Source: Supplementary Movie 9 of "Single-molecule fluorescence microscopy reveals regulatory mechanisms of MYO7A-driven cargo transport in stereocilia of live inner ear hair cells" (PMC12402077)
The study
The authors use a light-sheet microscope (diSPIM) to follow single myosin molecules in the stereocilia (actin-based protrusions) of live vestibular hair cells, in explants from newborn mice. They test how dimerization, or tethering the tail to membrane or actin, affects myosin behaviour.

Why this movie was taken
MYO10-MD, a motor head lacking the tail and dimerizing coiled coil, is a control monomeric myosin for the membrane-anchoring test. A P2 hair cell co-expresses HaloTag-MYO10-MD-FRB and the membrane protein IL2Rα-EGFP-FKBP; 500 nM AP21987 links the two. HaloTag is sparsely labelled with JFX554 (0.3 nM) so that single molecules can be seen. One panel, greyscale, apparently inverted (dark = fluorescence); the EGFP channel does not appear to be shown. Magenta circles, where present, mark molecules picked by the authors. Single plane, 100 ms per frame, printed clock 0.0 to 49.9 s, 37 °C. Scale bar 5 µm. The orientation of the cell is not labelled.

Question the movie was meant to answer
How do MYO10 motor heads behave in stereocilia when linked to the plasma membrane: do they move, and if so in what manner, direction and speed?

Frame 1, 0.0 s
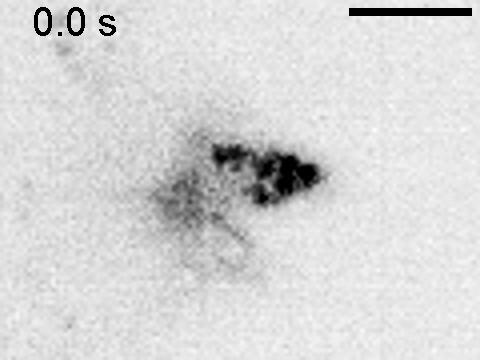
This vestibular hair cell carries a bundle of stereocilia, each a membrane sleeve around parallel actin filaments whose barbed ends face the tip. MYO10 walks toward barbed ends, normally as a dimer whose two heads can alternate so that one keeps hold of actin. The motor head alone has no partner, although in the companion recording made before AP21987 a few unanchored heads still ran tipward. Here AP21987 joins its FRB tag to FKBP on IL2Rα, a membrane-spanning protein. A head that lets go would then stay on the membrane, close to the actin core, and could rebind before it is lost. The experiment asks how that anchoring changes a monomeric motor's movement.

MYO10-MD is already very unevenly distributed: JFX554 signal is packed into dense, partly merged clusters along one bundle, while the region at the bundle's blunt end carries only diffuse, speckled label. The companion recording, apparently of this same cell, marks tipward runs heading for the tapered end, so that end is very probably distal and the diffuse region probably the cell's apex. The clusters may be tips of differing height or motors along shafts, and aggregates cannot be excluded. A faint, straight line about 2 µm long leaves the diffuse region and joins a faint loop, so it may be the rim of a rounded membrane lobe rather than a single stereocilium. One frame cannot show whether any motor is moving.

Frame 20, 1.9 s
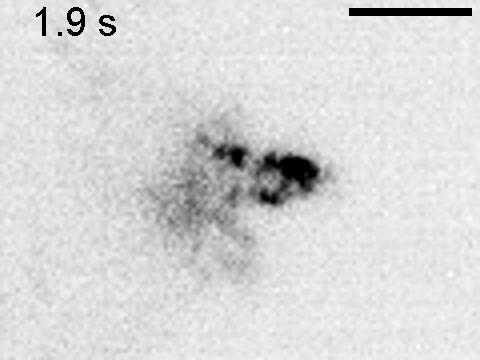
MYO10-MD is being redistributed within the bundle in fractions of a second, while the overall outline of the labelled region holds still. The clusters split, merge and change strength: the middle of the packed region thins, leaving a gap ringed by signal, while the tapered end stays dense throughout. Rigid aggregates would not be expected to do this, so that explanation weakens. The densest sites saturate the display, so exchange inside them could be larger than it looks. The earlier reading of each cluster as a possible tip also needs softening, since some may be motors in transit along the shafts.

Individual heads probably bind, move and detach here, with persistent retention at the tapered end, which fits the bundle's distal side. In the smaller, separate cluster the strongest signal shifts about 0.6 µm toward that end. This could be tipward movement, but also one group fading as another brightens, since both spots are present early on. Bleaching could explain part of the thinning. The faint line and the loop it joins persist without a trackable motor, so no speed can be assigned yet.

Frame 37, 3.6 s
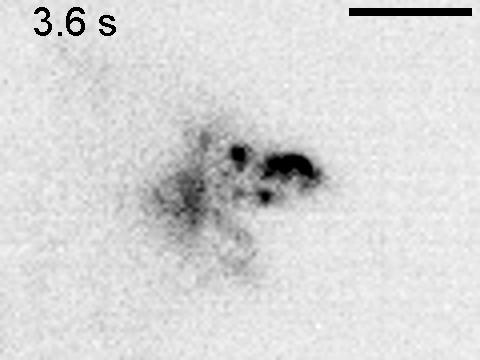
MYO10-MD is still exchanging rapidly within the bundle, but some sites hold motors far longer than their neighbours. The tapered end stays densely occupied while its signal is reshaped from frame to frame, ending as an arc along one edge. On the opposite edge, scattered signal thins to one compact spot. This fits heads repeatedly binding and releasing, with membrane tethering probably helping them rebind, although untethered heads could also turn over and bleaching could remove spots.

The smaller separate cluster keeps its strongest spot within about 0.1 µm for 1.7 s, while its weaker companion disappears late. Sustained tipward travel therefore does not explain that spot now, and the earlier 0.7 µm shift is better read as unproven motion or redistribution. A stereocilium tip or another retention site could hold this population. Label on the other side remains diffuse, probably mobile or out-of-focus motors, so no run or speed is resolved.

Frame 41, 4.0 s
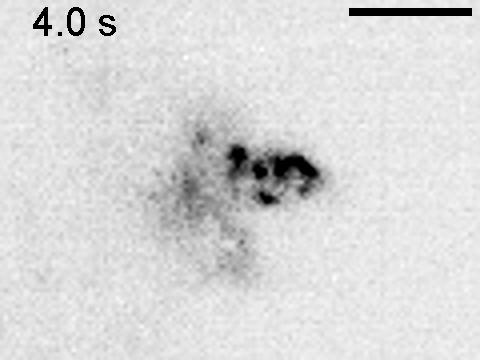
MYO10-MD keeps exchanging around sites that refill, which is what repeated binding and release by single heads would produce. The compact spot on the edge opposite the arc fades within 0.1 s, then regains strength over the next 0.3 s at nearly the same place. Irreversible bleaching cannot explain that recovery, so motors probably rebound or new ones arrived; dye blinking or a brief loss of focus remain possible.

Between the separate cluster and the arc, motors briefly bridge the gap, then resolve into a distinct spot. This spot seems to split from the arc's inner end, ending roughly 0.3 µm farther from the tapered end, opposite to the presumed tipward direction. That suggests local detachment and recapture rather than directed travel, although a change in which motors are bound would look the same. The arc and separate cluster stay in place, so retention still dominates here, and no processive run is resolved.

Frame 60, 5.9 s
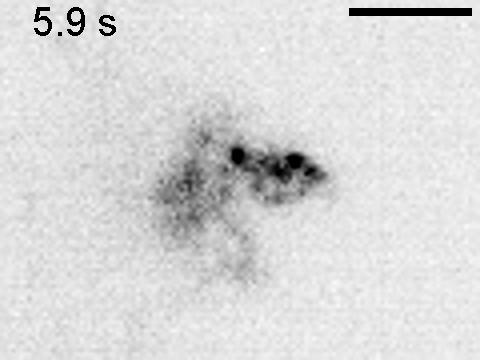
MYO10-MD is leaving many of its bound sites within seconds while a few keep hold, so the packed population is breaking up into separate long-lived and short-lived spots. The arc resolves into discrete spots, and the outermost stays strong until 5.8 s, then dims slightly at 5.9 s. The strongest remaining signal lies about 0.9 µm behind it, so the tapered end is no longer clearly the densest place. The dip is small and the display was saturated earlier, so it does not show a net loss of motors from the tips, but neither is there steady tipward accumulation.

The compact spot on the opposite edge fades by 4.3 s, returns weakly at 4.4 and 4.8 s, and by 5.3 s leaves only a diffuse rim. Its earlier recovery was therefore not stable retention, and repeated partial refilling fits rebinding better than a single bleaching event. The separate cluster's main spot stays within about 0.1 µm, while weaker companions appear beside it for only fractions of a second. One site probably holds motors firmly, or refills repeatedly, while neighbours bind briefly. Membrane tethering could favour such recapture, but no continuous directed run can be followed here.

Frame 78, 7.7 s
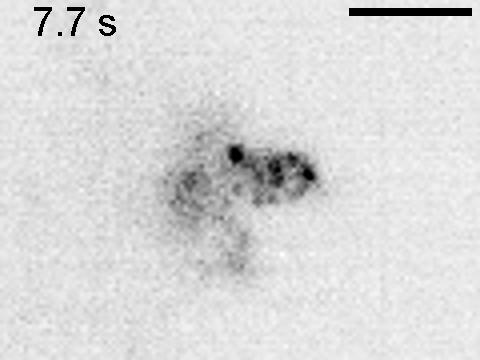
MYO10-MD stays at both ends of the arc while the balance between them swings, so the dip I described at the tapered end was brief and cannot be mainly bleaching. Motors at the outermost site remain labelled throughout, strengthen irregularly while the inner spot stays strong, and briefly form a continuous band with it. By 6.8–7.3 s the outermost site is the stronger of the two, yet the inner site loses only a little. The shift of weight over roughly 0.8 µm is in the presumed tipward direction, but it is not one run. Crossing that distance in the available 0.3–0.6 s would need about 1.3–2.7 µm/s; smooth MYO10 runs in filopodia reach about 1.4 µm/s [PMC5077179], so only the slow end is plausible for stepping. Exchange at two occupied sites, perhaps by diffusion along the membrane and rebinding, fits better.

On the opposite edge, motors appear as one or two spots, then fade to weak label, so binding there is again brief. The separate cluster's main spot stays within 0.1 µm, consistent with firm retention or steady replacement.

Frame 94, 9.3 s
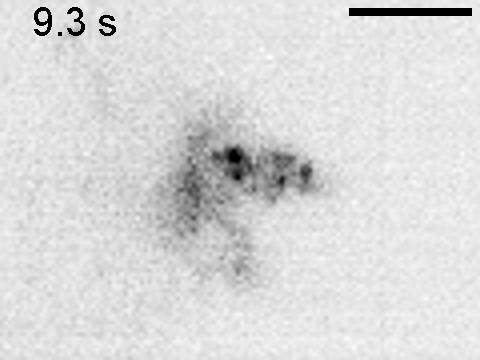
MYO10-MD shifts its balance from the packed region back to the separate cluster, which shows that even the most stable site is exchanging motors. The cluster's main spot weakens around 8.5–8.8 s, then is strong again by 9.3 s within about 0.1 µm of where it was. Replacement or rebinding now fits better than the firm retention I suggested, although blinking or focus drift could contribute. As it recovers, labelled motors form a short strand beside it that resolves into a companion spot about 0.8 µm away, lying across rather than along the presumed tipward direction.

In the packed region, motors concentrate at the inner site near 8.0 s while the tapered end dims, then spread into a branching pattern. The tapered end partly refills by 9.0 s, but both are weaker by 9.3 s. Motors are probably sampling many actin sites with membrane-assisted recapture, as no spot advances steadily. The diffuse region also changes from a rounded patch to a blurred band, probably mobile or out-of-focus motors.

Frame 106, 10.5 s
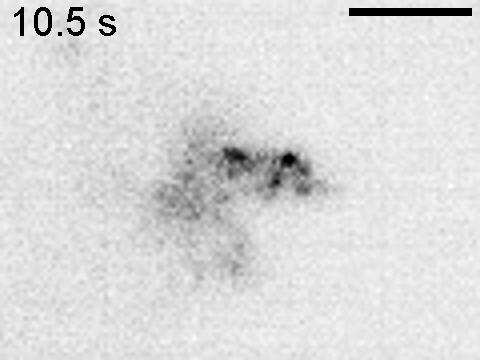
MYO10-MD is building up at a new site along one edge of the packed region, and the motors there are mainly captured rather than carried past. Label replaces a weak patch by 9.5 s, then condenses into the strongest compact spot by 10.1 s and persists to 10.5 s. Between 9.7 and 10.1 s its centre moves about 0.3 µm toward the tapered end, a rate plausible for MYO10 stepping. It then stops and slips back slightly, so recruitment of a second motor beside the first, or binding on a neighbouring filament, explains it equally well.

In the separate cluster, motors spread from one compact spot into a band about 1 µm long with shifting internal peaks, while the companion spot fades by about 10.1 s. That main spot is therefore not a fixed anchor, as I had suggested, but probably several nearby binding places exchanging motors. The tapered end stays weaker, with no steady tipward delivery visible.

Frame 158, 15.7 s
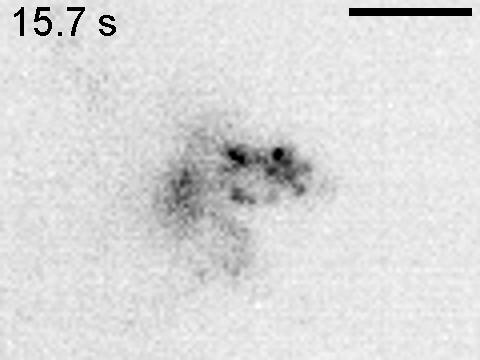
A single MYO10-MD molecule now appears to make a directed run, the first good candidate in this movie. The authors' circle picks it out in the separate cluster at 13.4 s and follows it in every frame into the gap toward the packed region. It covers about 0.9 µm by 14.6 s, roughly 0.7 µm/s, in the presumed tipward direction. Progress is uneven: the motor hardly advances until 14.0 s, crosses most of the distance by 14.4 s, then stays put in the gap until marking ends after 15.0 s. Membrane tethering probably keeps the lone head beside actin between strokes, so it can rebind and advance. Thus the retention and exchange I stressed earlier are not its only behaviour, although one short burst cannot exclude a diffusive excursion.

The marked signal is strong while inside the cluster and much fainter once in the gap, so neighbours probably contributed to the early spot and the starting point is uncertain. The motor stops short of the strong spot farther tipward, so it did not visibly deliver itself there.

Elsewhere, exchange continues. The separate cluster condenses by 13.1 s and then splits, while the tapered end briefly gains a compact spot. Motors on the opposite edge repeatedly regroup, and the diffuse region darkens, arguing against bleaching alone.

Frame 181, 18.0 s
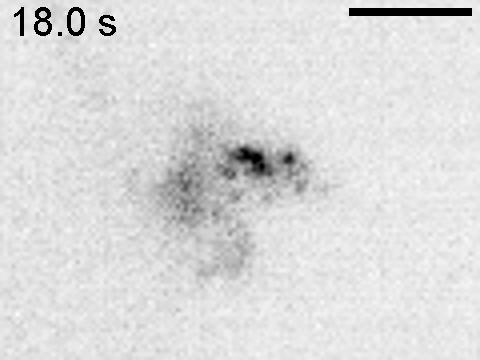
MYO10-MD is now gathering in the former gap between the separate cluster and the packed region, so accumulation is building at mid-bundle sites rather than at the presumed tips. Motors in the separate cluster first disperse into weaker spots, then form a dense oblique band about 2 µm long by 17.2 s, which thickens to 18.0 s. The heaviest point within it swings back and forth by up to 0.7 µm between neighbouring frames, while the band's centre stays within about 0.2 µm from 17.2 s on. Motors could be moving along shafts inside it, but the inner and outer spots strengthen together and there is no net advance, so recruitment with membrane-assisted rebinding fits better.

The strong spot just tipward of the earlier run's last position breaks up by 16.1–16.5 s, so it was not a lasting place of retention. A compact spot appears by 16.7 s, roughly 0.4 µm farther tipward, and recurs there, probably through refilling rather than one continuous run. The tapered end gains a brief spot near 16.1–16.4 s, then thins, and opposite-edge binding largely fades.

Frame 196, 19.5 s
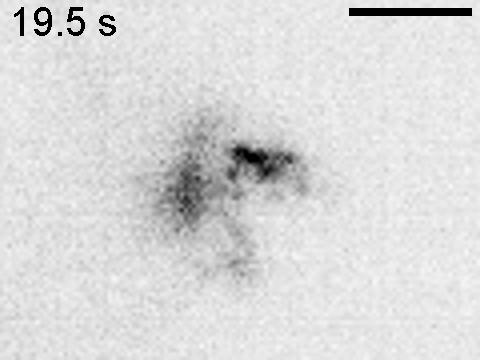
MYO10-MD is now mostly being held where it had gathered in mid-bundle, and shows no sustained travel toward the tapered end. The strongest spot stays within roughly 0.2 µm for 1.5 s, so the earlier shift of label into this gap has not continued as a steady advance. Just tipward of it, a companion separates by 18.5 s, about 0.8 µm away, and remains near that position until signal spreads between them by 19.5 s. An initial 0.3 µm step followed by a pause could be one head moving, but recruitment at a neighbouring site fits as well.

The compact spot farther tipward weakens and breaks up around 19.0 s, with only partial recovery, so its motors bind less lastingly. Between the packed and diffuse regions, a small isolated spot brightens at 18.8–19.0 s without changing place, then fades. It may be one or a few motors binding and releasing, since tethering to the membrane does not guarantee a directed run. Defocus or blinking could also end it. The diffuse population strengthens by 19.2–19.5 s, through arrivals or focus change.

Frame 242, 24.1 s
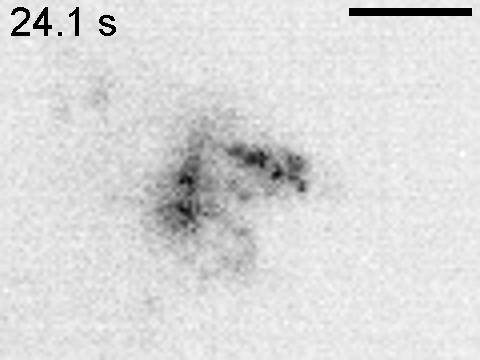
MYO10-MD is held at one site for seconds while motors elsewhere in the bundle keep exchanging. By about 20.9 s the dense mid-bundle band has contracted to a compact spot about 0.6 µm tipward of its inner end, where label was already present at 19.5 s, so redistribution explains this as well as stepping. The spot then wanders within about 0.3 µm until 24 s, tipward until 22 s and partly back by 23 s. A freely moving motor at the earlier candidate's 0.7 µm/s would have crossed over 2 µm, so these heads are probably rebinding or being replaced locally.

A second site, about 0.8 µm away, refills from 22.7 s and is strong at 23.3 s. By 24.1 s motors form a row of discrete spots out to the tapered end, which refills. Tipward delivery could contribute, but no single spot can be followed along the row.

Opposite-edge binding is strongest around 21.6–22.4 s, fades, and recurs at nearly the same place by 23.6–24.1 s, as expected for a site that refills. The diffuse region smooths, then regains two concentrations near their 20.3 s positions, so my view of it as simply mobile or blurred motors may miss recurrent binding sites there.

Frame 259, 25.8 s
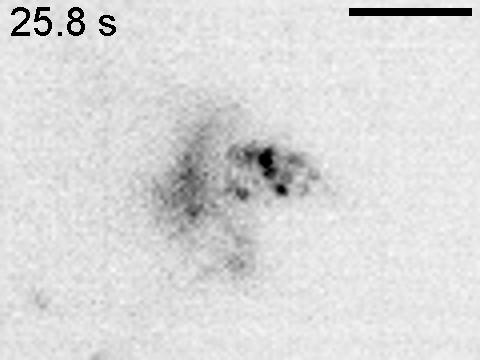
One MYO10-MD population now stays bound while its position creeps slowly tipward. The dominant mid-bundle spot condenses by 24.4 s, then shifts only toward the tapered end, about 0.2–0.25 µm by 25.8 s, or nearly 0.2 µm/s. Neighbouring signal does not shift with it, so drift of the bundle is unlikely. This is slower than the earlier 0.7 µm/s candidate. A lone head that must release, stay near actin on the membrane and rebind might advance this haltingly. However, the same spot wandered tipward at a similar rate between 20 and 21.4 s and then slipped partly back, and it is strong enough to hold several dyes. Recruitment on its tipward side could therefore produce the same shift.

Elsewhere binding is brief. Three compact spots near the tapered end are lost between 24.4 and 24.7 s, leaving faint label that reaches slightly farther out. By 25.5–25.8 s a new spot appears about 1.4 µm from the dominant one, mostly across the presumed axis, probably captured there. The diffuse region's two concentrations fade again, so binding there is not lasting, though defocus may contribute.

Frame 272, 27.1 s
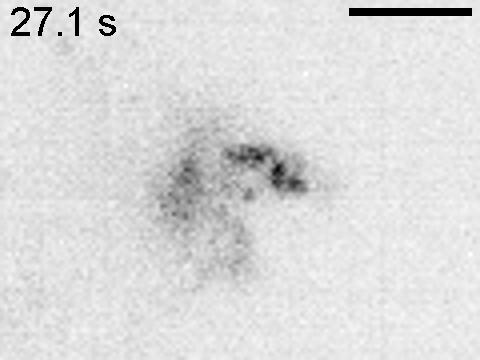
MYO10-MD breaks up its dominant mid-bundle population instead of carrying it farther tipward. The strong spot stays compact to about 26.2 s while losing signal, has lost nearly half by 26.6 s, and gives way to a row of weaker spots. Its centre meanwhile stays put or slips back 0.1–0.2 µm, so the slow creep I described did not continue, and uneven recruitment now explains it better. Heads probably detached and some rebound nearby, although bleaching could account for part of the loss.

Motors at the next site tipward settle from 26.0 s and then stay within about 0.15 µm, becoming prominent as the neighbour fades. Heads released from one site may be recaptured at the other, but no spot can be followed between them. Just beyond it, label spreads another 0.5–0.6 µm tipward from about 26.7 to 27.1 s. That is rather fast for one stepping head, so membrane diffusion and recapture, or new binding, seem likelier than a run. On the opposite edge, a spot scatters, then a compact one appears about 0.3 µm away at 26.7 s and soon weakens, which is again brief binding.

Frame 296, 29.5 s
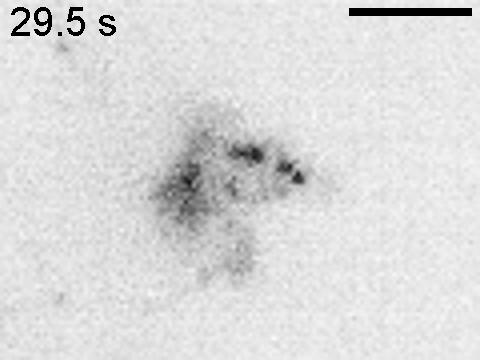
MYO10-MD both refills a fixed site and shifts slowly tipward at a neighbouring one. The outermost site stays in position within about 0.2 µm: it thins by 27.7–28.5 s, refills by 28.7 s and remains compact to 29.5 s. Its inner neighbour is strong until 28.6 s, then is not lost but appears farther along: over 28.6–29.4 s the spot lies progressively nearer the outermost site, by almost 0.4 µm, roughly 0.4 µm/s. A membrane-held head stepping haltingly could do this, but the spot is unclear in one frame, so replacement at an adjacent site fits too. The inner spot is still present when the outermost refills, and crossing the 0.9 µm in 0.2 s would need over 4 µm/s, so that refilling comes from new binding or membrane diffusion with recapture. The mid-bundle site I described as breaking up is occupied throughout, so that loss was temporary.

On the opposite edge, weak signal re-forms up to 0.6 µm farther from the tapered end, again probably by rebinding. Well outside the bundle, a faint spot holds still until 28.4 s, then shifts about 0.7 µm by 29.1 s. It could be a membrane-linked motor or stray dye, and is not clear evidence of walking. The diffuse population strengthens by 29.5 s through arrivals or focus change.

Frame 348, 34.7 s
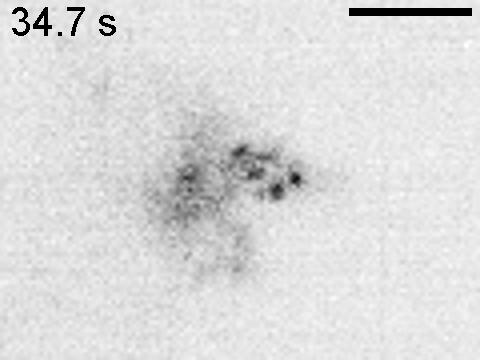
MYO10-MD now occupies the edge opposite the mid-bundle cluster for seconds, so binding there is not always brief, as I had described it. Weak, spread label condenses into a compact spot by 30.8 s, which is then labelled almost continuously. It stretches toward the outermost site at 33.7–33.8 s, then is compact and strong again at 34.7 s, within about 0.2 µm of its earlier position. Such filling without net advance fits local capture and rebinding, which membrane tethering could favour.

The outermost site stays occupied within about 0.1 µm, with only short dips, while its inner neighbour is lost by about 30.1 s. In the separate cluster, the inner spot also recurs within about 0.2 µm. Motors beside it regroup, and at 34.7 s a spot strengthens about 1 µm away, mostly across the presumed axis and where weaker label had appeared near 32.7–33.3 s, so reoccupation is likelier than tipward stepping. Crowding and flickering keep individual motors from being followed here.

The diffuse population condenses at 30.4 s, disperses by 31.2 s and is weaker by 34.7 s, through unbinding, bleaching or defocus.

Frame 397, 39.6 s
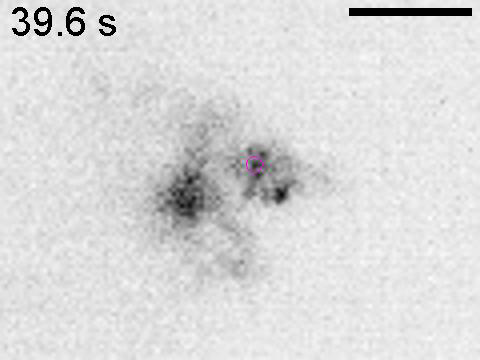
A second MYO10-MD molecule now appears to move in a directed way, in the same direction as the earlier candidate and at a similar pace. The authors' circle follows it in every frame from 38.2 s at the inner edge of the separate cluster. The spot is faint at first and strong from 38.6 s. By 39.6 s it lies about 0.7 µm closer to the tapered end, roughly 0.5 µm/s overall and about 0.7 µm/s in its fastest stretch, before slowing over the last 0.3 s. Repetition of this behaviour strengthens the case that a lone head, probably kept near actin by its membrane anchor, can make short tipward runs. A crowded cluster still leaves its identity uncertain at the end, where the spot has faded into its neighbours.

Most motors do not advance this way. The outermost site, which I described as persistently occupied, dims by 35.0 s and is gone by 36.0 s. The opposite-edge site dims at 35.5 s, refills by 35.9 s and then stays labelled, stretching toward the outermost site near 37.5 s and ending about 0.3 µm farther tipward. A strong mid-bundle spot at 37.2–37.4 s is largely gone by 38.0 s. The diffuse population condenses and strengthens by 39.6 s, through arrivals or a focus change.

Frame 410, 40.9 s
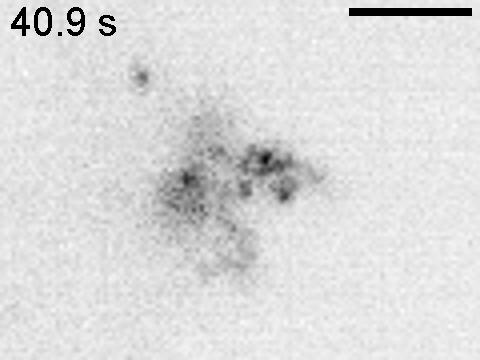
MYO10-MD may have carried on a little past the second directed run, but the handover is doubtful. The circle is gone by 39.8 s, after holding almost still for 0.2–0.3 s. The nearest strong label then lies about 0.35 µm farther tipward by 39.9 s and about 0.5 µm on by 40.5 s, staying near there to 40.9 s. The first shift is fast for a head that had just slowed, and label was already present there, so other motors binding at that site explain it at least as well. The signal also breaks into several parts at 40.2–40.7 s, so identity is lost.

Other heads stay local. The opposite-edge site dims at 40.0 s, recovers within 0.2–0.4 s and then weakens again, all within about 0.2 µm, as expected for rebinding or blinking. Within the dispersing diffuse population a compact spot recurs near one place, supporting some binding there.

Well outside the bundle, a label appears by 40.2 s and strengthens almost in place. It could be an immobilised motor, stray dye or something entering focus, and gives no evidence of walking.

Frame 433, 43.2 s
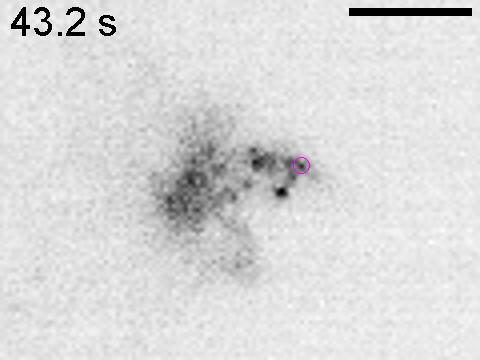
MYO10-MD now gives the best evidence so far that a lone, membrane-linked head can travel tipward. The authors' circle follows one molecule in every frame from the mid-bundle cluster at 41.6 s to near the tapered end at 43.2 s. It covers about 1.25 µm, nearly 0.8 µm/s, similar to the faster stretches of the two earlier candidates. It never turns back across this distance, which makes a chance diffusive excursion unlikely.

Progress is uneven: the motor advances only about 0.1 µm from 42.0 to 42.4 s, then nearly 0.5 µm by 42.8 s, and almost stops over the last 0.2 s near the tapered end. A single head probably alternates binding, release and brief membrane-held drift, although localisation error contributes. Its signal is strong until 42.7 s but faint from 42.8 s, so neighbouring motors may have added to the early spot and a switch of identity remains possible in the last third.

Other heads stay local: the opposite-edge site spreads, then refills compactly by 43.2 s within about 0.2 µm of its earlier place. The label outside the bundle fades without travelling.

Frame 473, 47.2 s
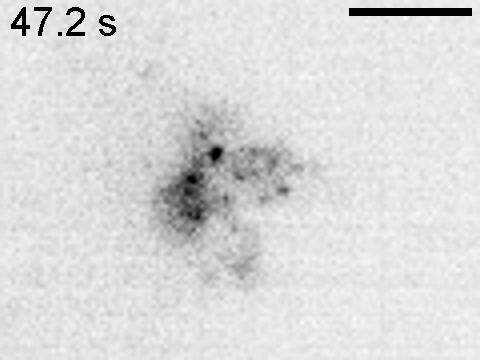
MYO10-MD now concentrates at a site far from the presumed tips, so the latest tipward run does not develop into general accumulation at the tapered end. Between the diffuse region and the packed bundle, nearly 2 µm behind the mid-bundle cluster, weak label condenses by 44.5 s and strengthens into the most conspicuous spot of this stretch by 46.5–47.2 s. From 45.0 s it shifts about 0.2 µm toward the tapered end, slowly and fairly evenly at roughly 0.1 µm/s. A single walking head would have travelled about 2 µm at the earlier run speed. Motors have probably been captured there, perhaps several heads rebinding to actin from the membrane, with a slight tipward bias; uneven recruitment could also displace the centre.

The circled molecule is no longer marked after 43.3 s. By 43.9 s the nearest strong spot lies about 0.5 µm to one side, so continuation of its run cannot be established. Motors in the packed region lose their discrete spots from 45.9 s, and the opposite-edge site fades almost in place. The diffuse population strengthens into an aligned set of spots at 47.0–47.2 s; redistribution or a focal shift could explain these opposite changes, but bleaching alone could not.

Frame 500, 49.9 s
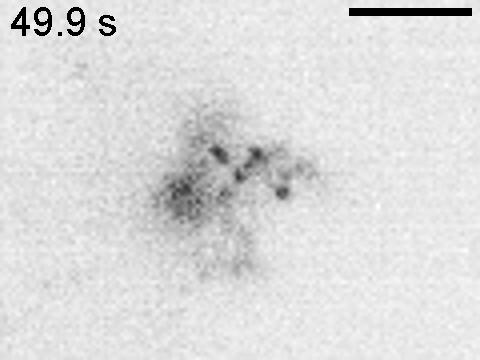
MYO10-MD ends the movie mostly held and recaptured at recurring places, with no new marked run. The conspicuous population behind the mid-bundle keeps creeping tipward at about 0.1 µm/s to 49.2 s, another 0.2 µm, while its signal weakens and finally elongates. At 0.7 µm/s a walking head would have covered almost 2 µm in this interval, so several heads are probably rebinding there from the membrane and gradually leaving or bleaching. The steady bias is suggestive of motor activity, but gain and loss of motors on either side could produce it.

Motors in the packed region regain discrete spots, so their earlier loss was reversible. Mid-bundle label condenses by 48.6–49.0 s, then separates into two linked spots about 1.1 µm apart by 49.9 s. The rear one lies where a weaker spot sat at 47.2 s, so site reoccupation is likelier than backward walking. The opposite-edge site strengthens at 48.1 and 49.9 s within 0.1 µm. The diffuse region's aligned spots merge into one dense patch, peaking near 48.5 s at its strongest of the movie and thinning by 49.0 s, through arrivals or a focal change.

Overall, the circled molecules suggest that membrane-linked heads can make short tipward runs of 0.7–1.25 µm at roughly 0.5–0.8 µm/s. The companion recording without AP21987 marks two faster runs, about 0.7–1.1 µm at 0.7–1.4 µm/s, so anchoring appears to slow the movement rather than to create it, on very few molecules.

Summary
Stereocilia hold parallel actin filaments, with barbed ends at the tips, inside a membrane sleeve. MYO10 walks toward barbed ends, normally as a dimer. Here AP21987 links lone MYO10 heads to a membrane protein, which probably keeps a detached head close enough to actin to rebind.

MYO10-MD starts densely packed in the bundle (0.0 s), then redistributes within fractions of a second. Most motors bind, leave and return at recurring places. The tapered end, very probably distal, stays occupied to about 9 s and then thins, whereas mid-bundle sites dominate around 18–27 s. From about 31 s a site on the opposite edge fades and refills, and it is still occupied at 49.9 s. Three circled molecules make apparent tipward runs, at 13.4–15.0, 38.2–39.7 and 41.6–43.3 s. These do not build lasting tip accumulation: the tapered end is faint at 49.9 s. Bound label in the bundle falls by more than half while the diffuse population beside it persists, peaking near 48.5 s, so bleaching and motor loss may both contribute.

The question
Partly. Membrane-linked MYO10 heads appear able to move directionally toward the tips, but most stay local. The circled molecules advance about 0.9 µm (mostly by 14.6 s), 0.7 µm and 1.25 µm, at roughly 0.5–0.8 µm/s, with bursts and pauses. The third is the best evidence, followed in every frame without turning back. All head toward the tapered end. Orientation is unmarked here, but the companion recording before AP21987, apparently of the same cell, marks runs in that direction as tipward. Its two marked heads move at about 0.7–1.4 µm/s, so lone heads can run without the anchor, and anchoring seems to make the runs slower. That comparison rests on five molecules chosen by the authors. Crowding leaves molecular identity uncertain, and with no EGFP channel shown the movie cannot confirm that each head is linked.

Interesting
First, motors return to the same places, notably the opposite-edge site (about 31–49.9 s). These could be individual stereocilium tips or accessible stretches of actin. I am fairly sure of the recurrence, but not its cause. Simultaneous actin and tip-marker imaging, with sparser labelling, would locate the sites.

Second, progress is uneven at two scales. The best run nearly pauses at 42.0–42.4 s, then advances almost 0.5 µm by 42.8 s, and some bright groups creep tipward at only 0.1–0.2 µm/s (24–26 and 45–49 s). Heads may alternate between actin binding and membrane-held drift. Confidence is low, because localisation error, an identity switch or uneven recruitment could mimic this. Faster tracking of isolated molecules, with and without AP21987 and with an ATPase-dead head, would test it.

Third, bound label at the tapered end declines from 0.0 to 49.9 s, despite refilling, while the diffuse population persists. Labelled motors may be lost there faster than they arrive, perhaps with different exchange in the two pools. I am moderately sure of the contrast; display saturation in the first seconds hides part of the early signal, and focus could exaggerate the difference. Volumetric imaging with bleaching controls and local photobleaching recovery would separate these.

